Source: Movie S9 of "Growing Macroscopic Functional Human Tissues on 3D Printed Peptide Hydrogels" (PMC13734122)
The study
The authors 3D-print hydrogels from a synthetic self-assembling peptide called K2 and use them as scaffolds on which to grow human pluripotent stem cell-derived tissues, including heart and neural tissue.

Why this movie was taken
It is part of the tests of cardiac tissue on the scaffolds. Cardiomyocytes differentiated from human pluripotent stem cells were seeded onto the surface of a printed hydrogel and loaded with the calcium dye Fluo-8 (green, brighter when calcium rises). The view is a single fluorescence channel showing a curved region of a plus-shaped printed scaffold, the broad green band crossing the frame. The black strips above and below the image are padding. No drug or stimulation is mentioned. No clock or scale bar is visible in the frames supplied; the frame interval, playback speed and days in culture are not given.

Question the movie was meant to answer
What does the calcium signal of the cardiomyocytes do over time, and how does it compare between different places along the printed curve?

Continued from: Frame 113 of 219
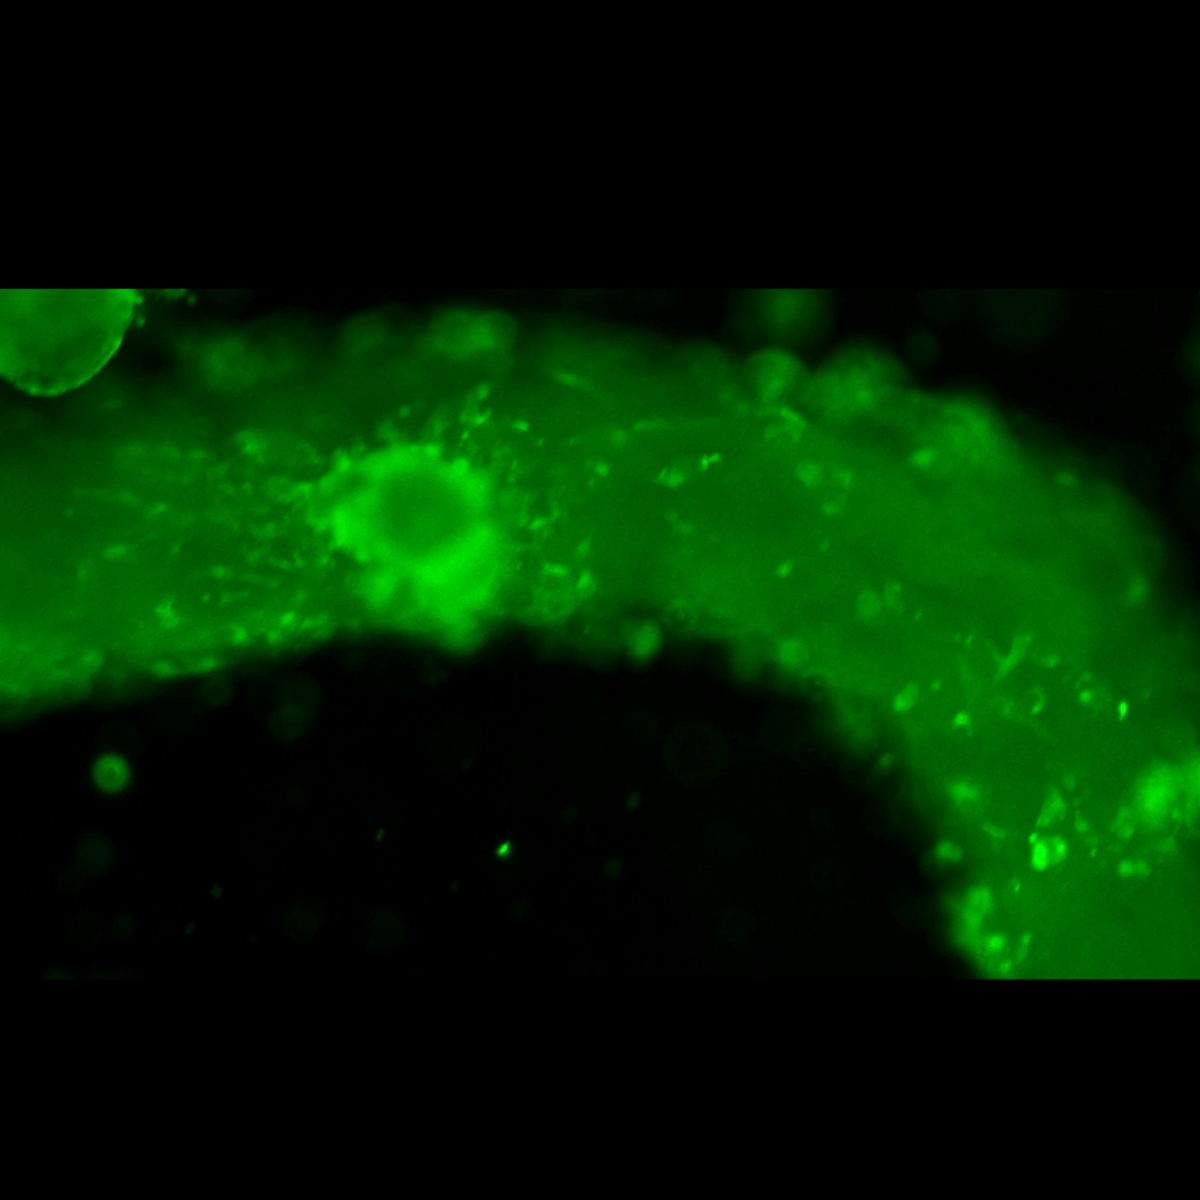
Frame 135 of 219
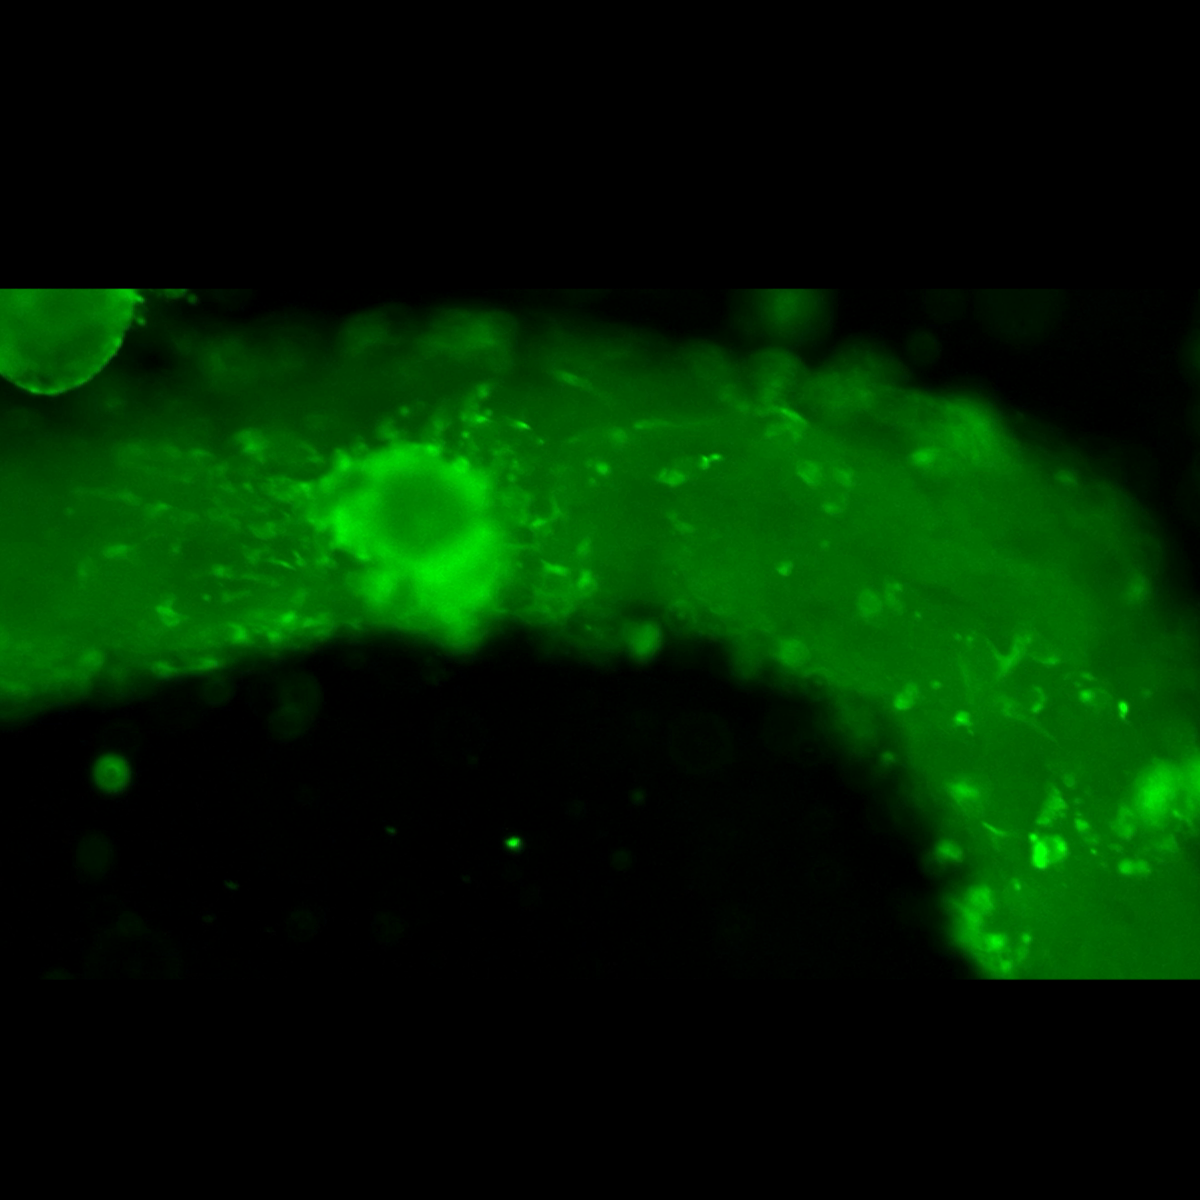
Cardiomyocytes along the whole curve are completing recovery from the third transient and approaching diastolic, or resting, calcium. Fluo-8 keeps falling in the far arm's layer and outer mounds, with a smaller fade on the bend, which fired earlier. The late mound beside the lead mound stays bright to about frame 120, then dims in place through frame 135. It has now completed two full rises and falls of its own, which supports calcium transients there over local movement.

No region has fired a fourth time. If the interval near 45 frames holds, the bend should fire at about frames 136 to 138.

The branched cell and thin processes beside the cluster sharpen again late in the decline, as in the second cycle. That repeat makes one-way focus drift less likely and fits the surface settling back as cells relax, although the first cycle's earlier sharpening and the loose round cell's changing sharpness leave this uncertain. The ring-like cluster stays steady.

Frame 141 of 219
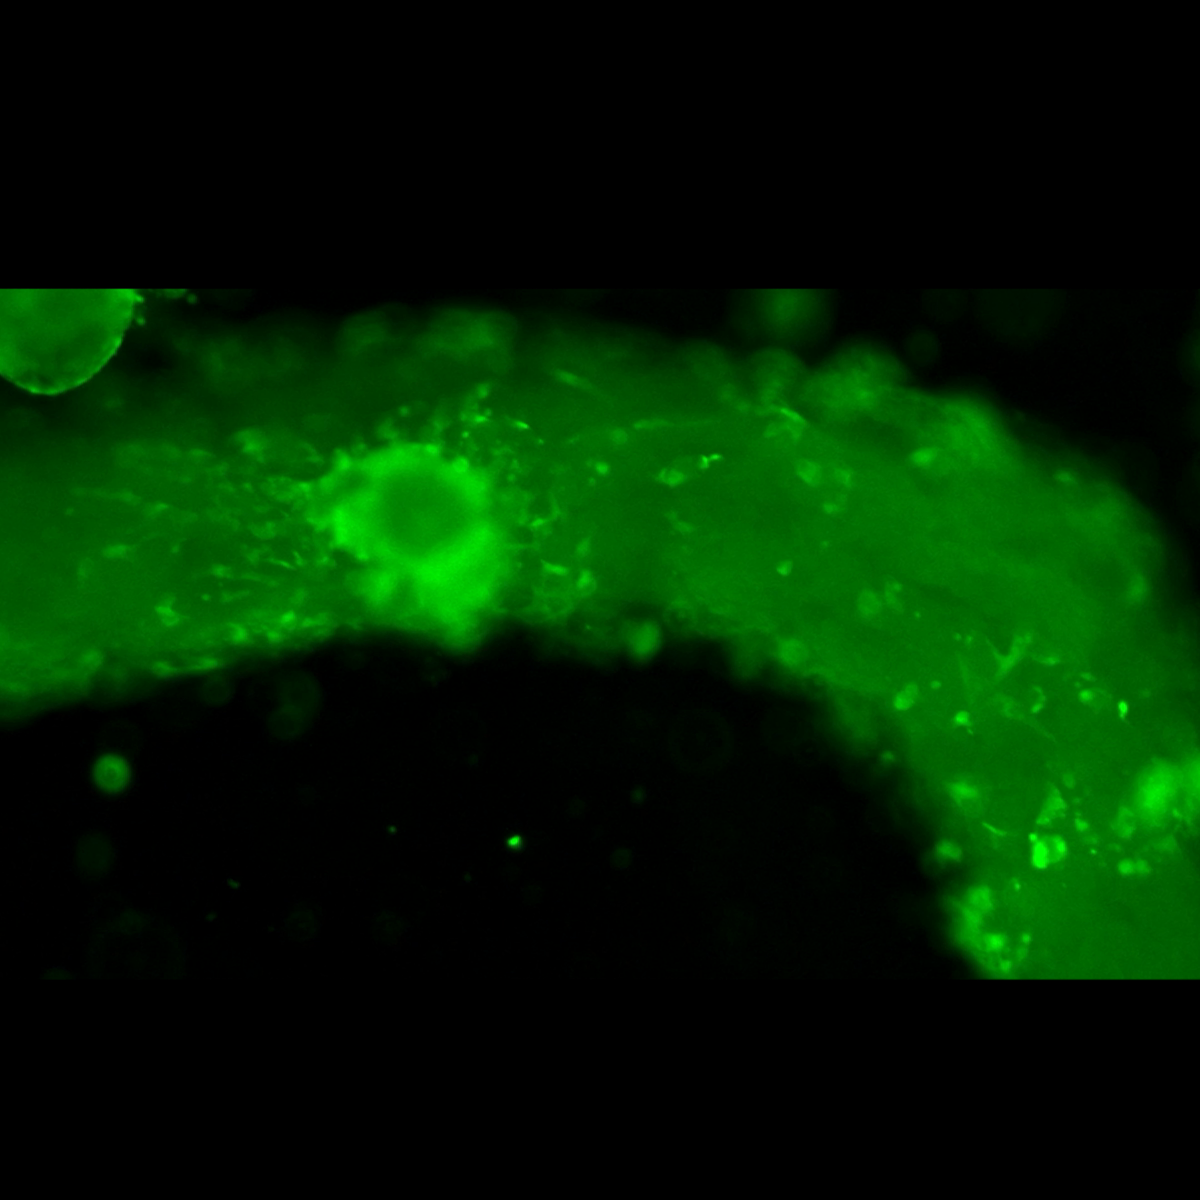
Cardiomyocytes on the bend have fired a fourth time, so their spontaneous calcium cycling continues. Fluo-8 is still low in the lead mound and outer rim at frame 136, then brightens in both at frame 137. The rim almost completes its rise in that step, while the lead mound and the inner part of the bend are less than halfway up, so excitation again appears to start near the outer rim and spread across the bend. The embedded small cells and branched cell hold position and focus, favouring calcium release over movement. The latest interval is about 45 frames, like the two before it, so the bend is pacing regularly within the timing the movie allows.

The far arm is still at rest in the image shown at frame 137. That same image is held through frame 141, so the arm's delay cannot be judged until the next refresh and its absence here says nothing against conduction at a fixed lag. The late mound beside the lead mound shows no rise either, as expected if it follows its own slower rhythm.

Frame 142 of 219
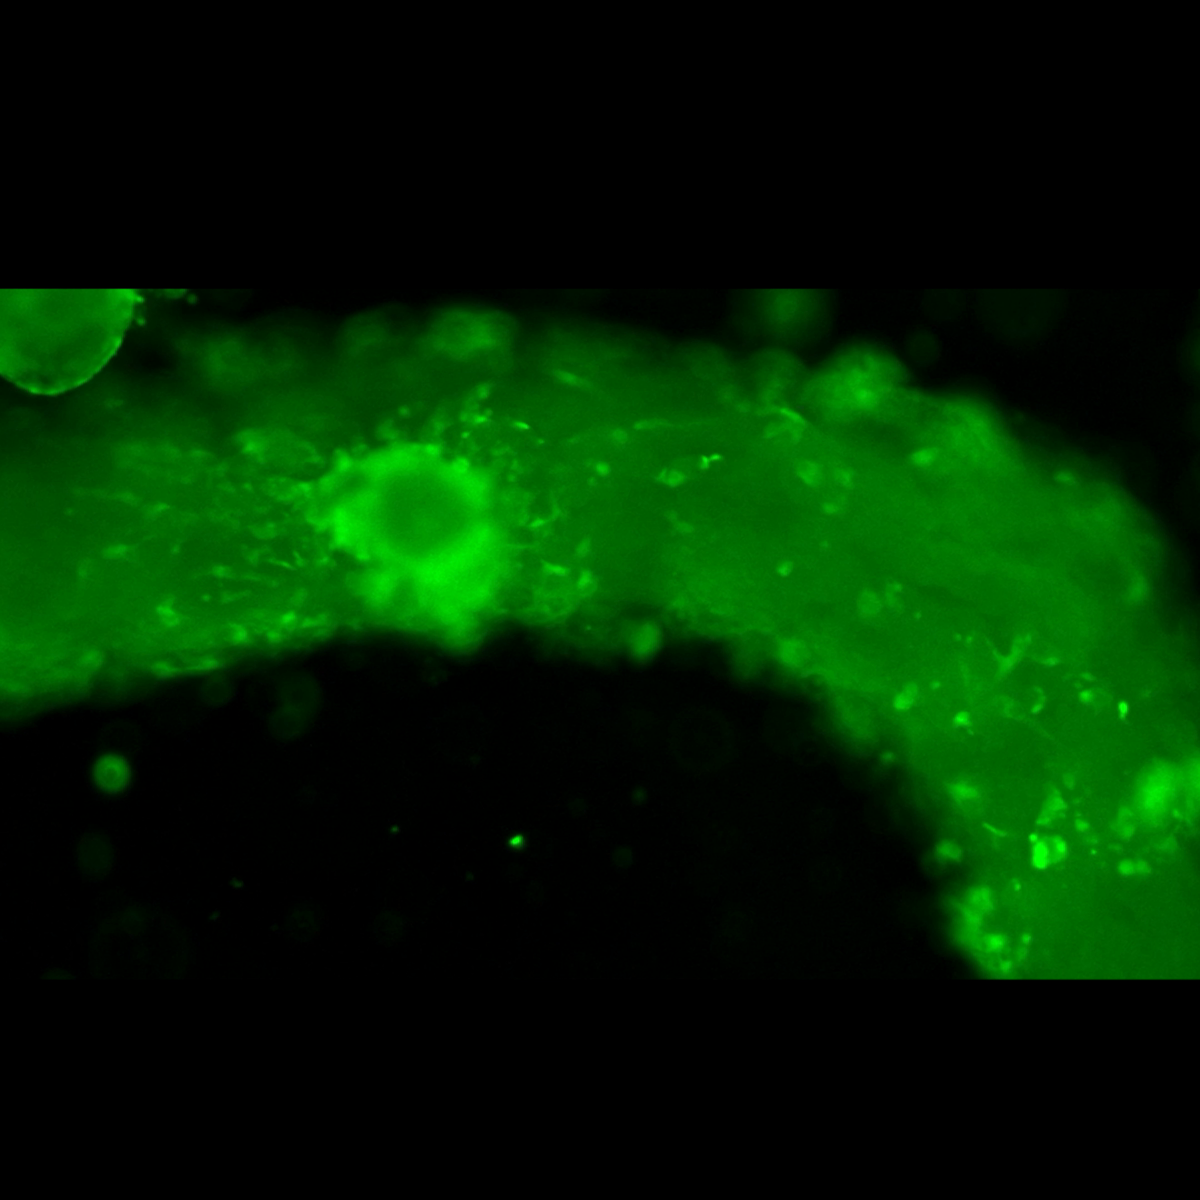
Cardiomyocytes in the far arm have fired a fourth time, behind the bend again. In this image refresh, Fluo-8 brightens in the outer mounds, the layer along the inner edge and a patch beside the ring-like cluster. The small cells among them stay put and in focus, so this is calcium release rather than movement.

The brightening spreads well beyond the bend but is not uniform. The patch and the mounds just past the cluster rise strongly, while the inner-edge layer farther along gains less. The inner part of the bend is also still brightening, so excitation runs through the tissue between bend and arm rather than appearing at two separate sites. That fits a wave passing along gap-junction-coupled cells and does not require a single weak, slow stretch.

The order has now held for four cycles. The five frames since the bend's rise are a single refresh, so this lag is compatible with the earlier ones. The cluster shows no clear transient, but active cells border it, so it need not block the wave.

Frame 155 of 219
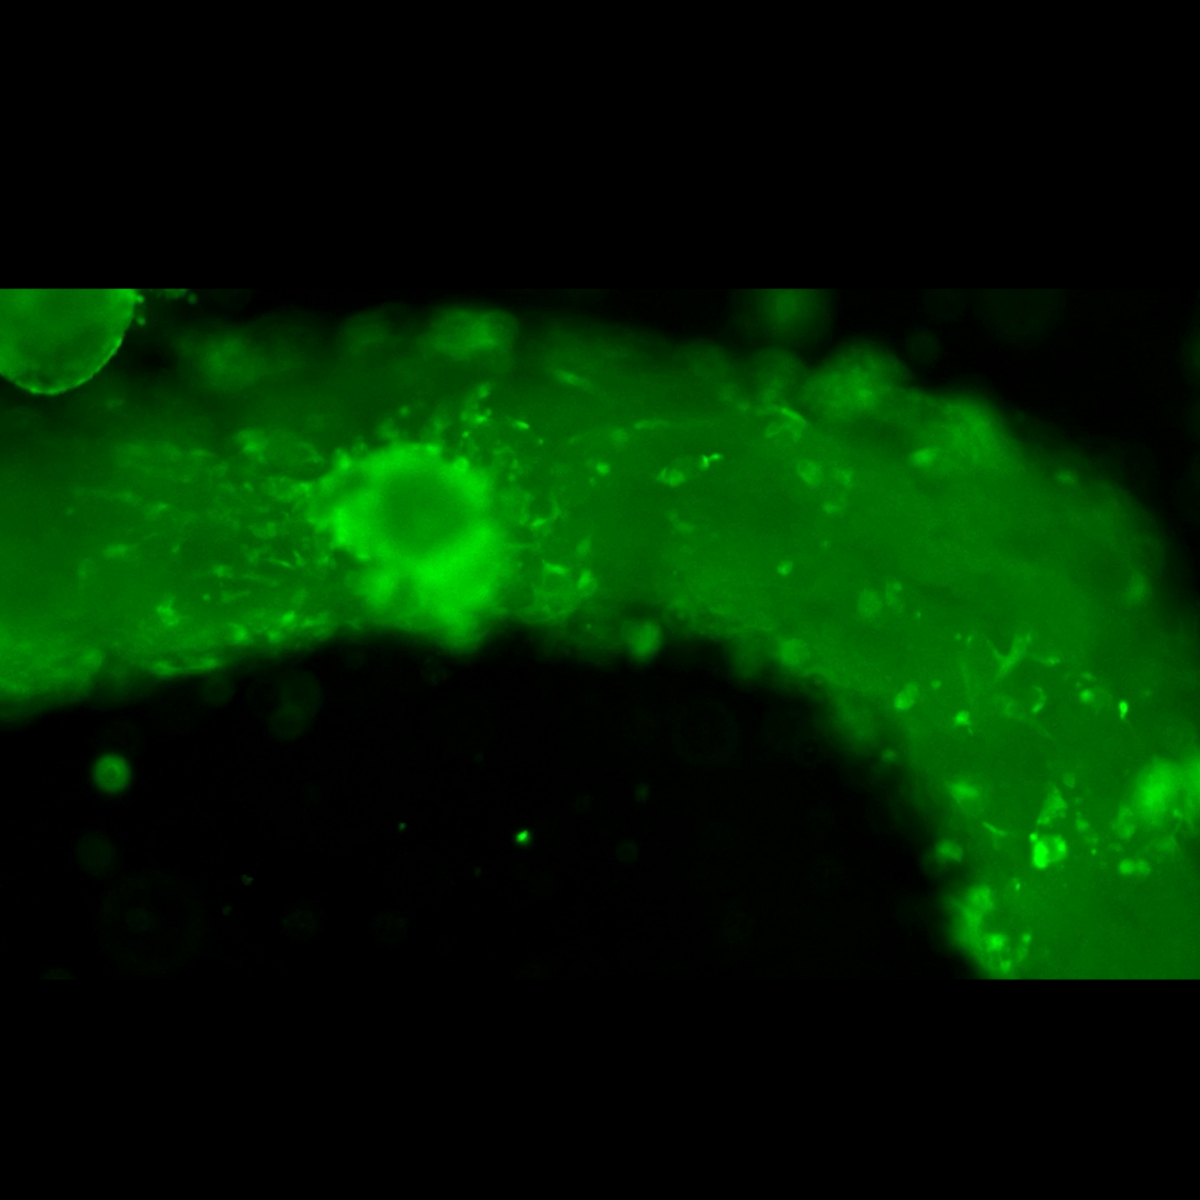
Cardiomyocytes on the bend finish their fourth rise and turn to clearing calcium. The lead mound gains a little more Fluo-8 signal and holds its peak to about frame 151, while the outer rim, which rose first, is already falling by 149; both then decline gradually to frame 155, as does the layer across the bend. The same abrupt rise and slow fall has now occurred four times with similar peaks, so release and removal, probably by SERCA and the sodium-calcium exchanger, still recover fully enough to sustain beating.

The far arm completes its rise by about frames 146 to 149, its farthest layer last, and has begun to ease. It remains fairly bright at frame 155, as expected from its later start. The attached small cells keep their place and the branched cell keeps its shape, so the fade is not explained by tissue movement.

The late mound beside the lead mound does not rise at all; its faint signal settles slightly while its neighbour peaks and fades. In the third cycle it had fired about 14 frames after the bend, so a fixed delay would have shown here. Its absence favours an independent, slower rhythm. The ring-like cluster is again steady.

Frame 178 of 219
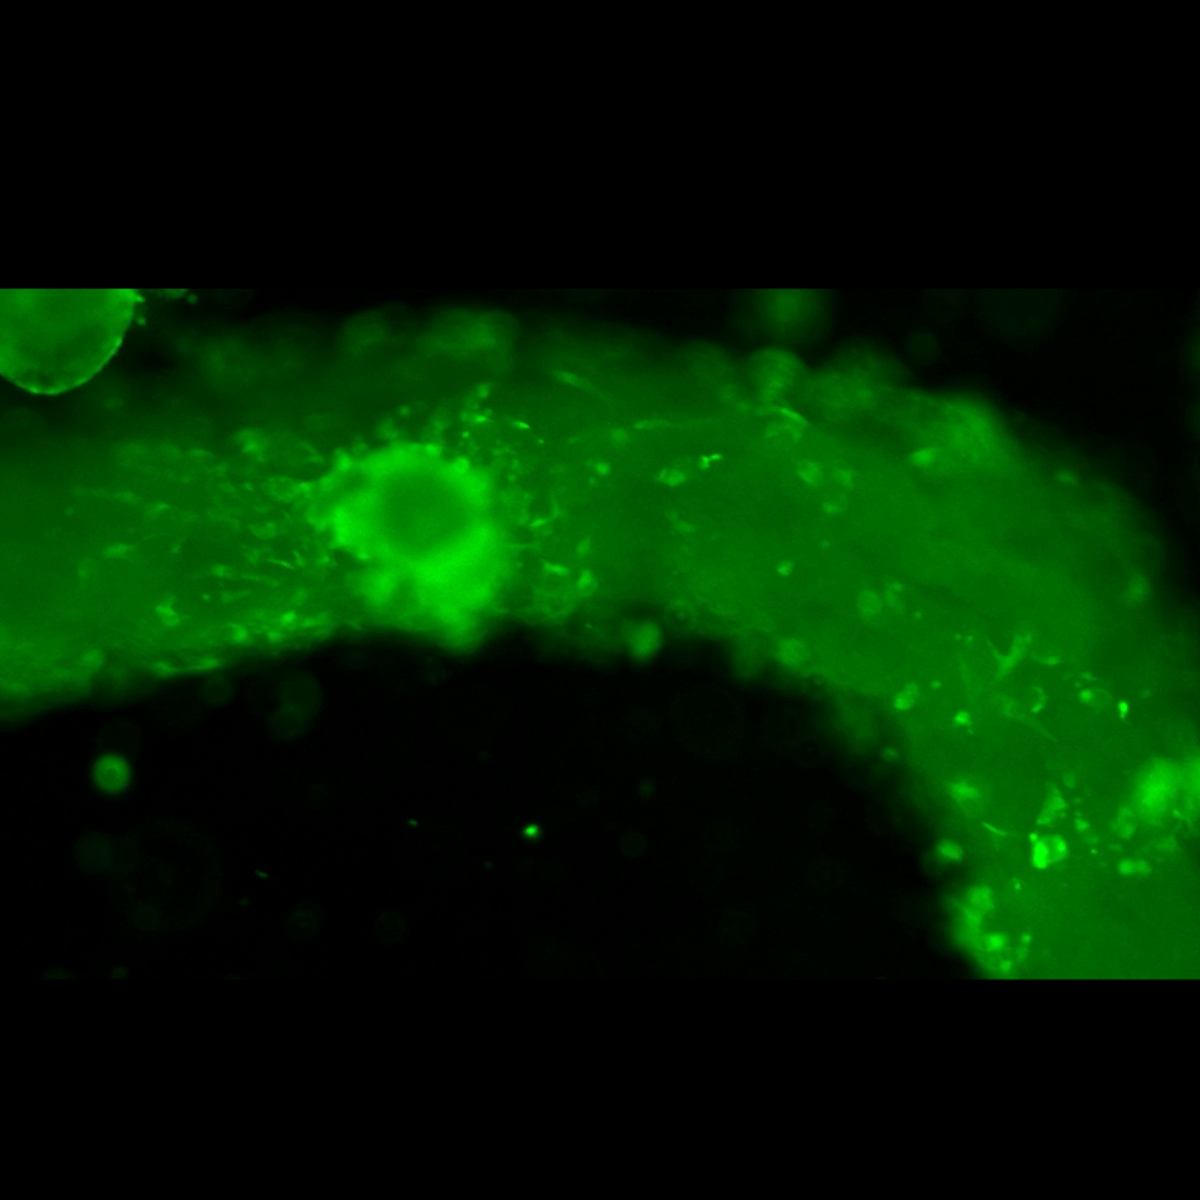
The small group of cardiomyocytes beside the lead mound has fired out of step with the rest of the curve for the third time. The late mound is faint through frame 164, starts to rise at 165, peaks at about 170 to 177 and is only beginning to dim at 178, while the lead mound touching it keeps fading. Nearby attached cells hold their position, so another calcium release is likelier than movement.

Its rises, near frames 35, 106 and 165, are about 71 and 59 frames apart, against about 45 for the bend. Its delay behind the bend's latest beat has gone from about 32, to 14, to 28 frames, and it skipped the bend's second beat entirely. A delay that wanders like this favours a slower, less regular local pacemaker with weak or absent gap-junction coupling to its neighbour, although intermittently blocked conduction remains possible. Contact alone therefore does not ensure synchrony here.

Elsewhere, both the bend and the far arm finish clearing calcium from the fourth transient. No fifth rise has begun on the bend, where one is due at about frames 181 to 184.

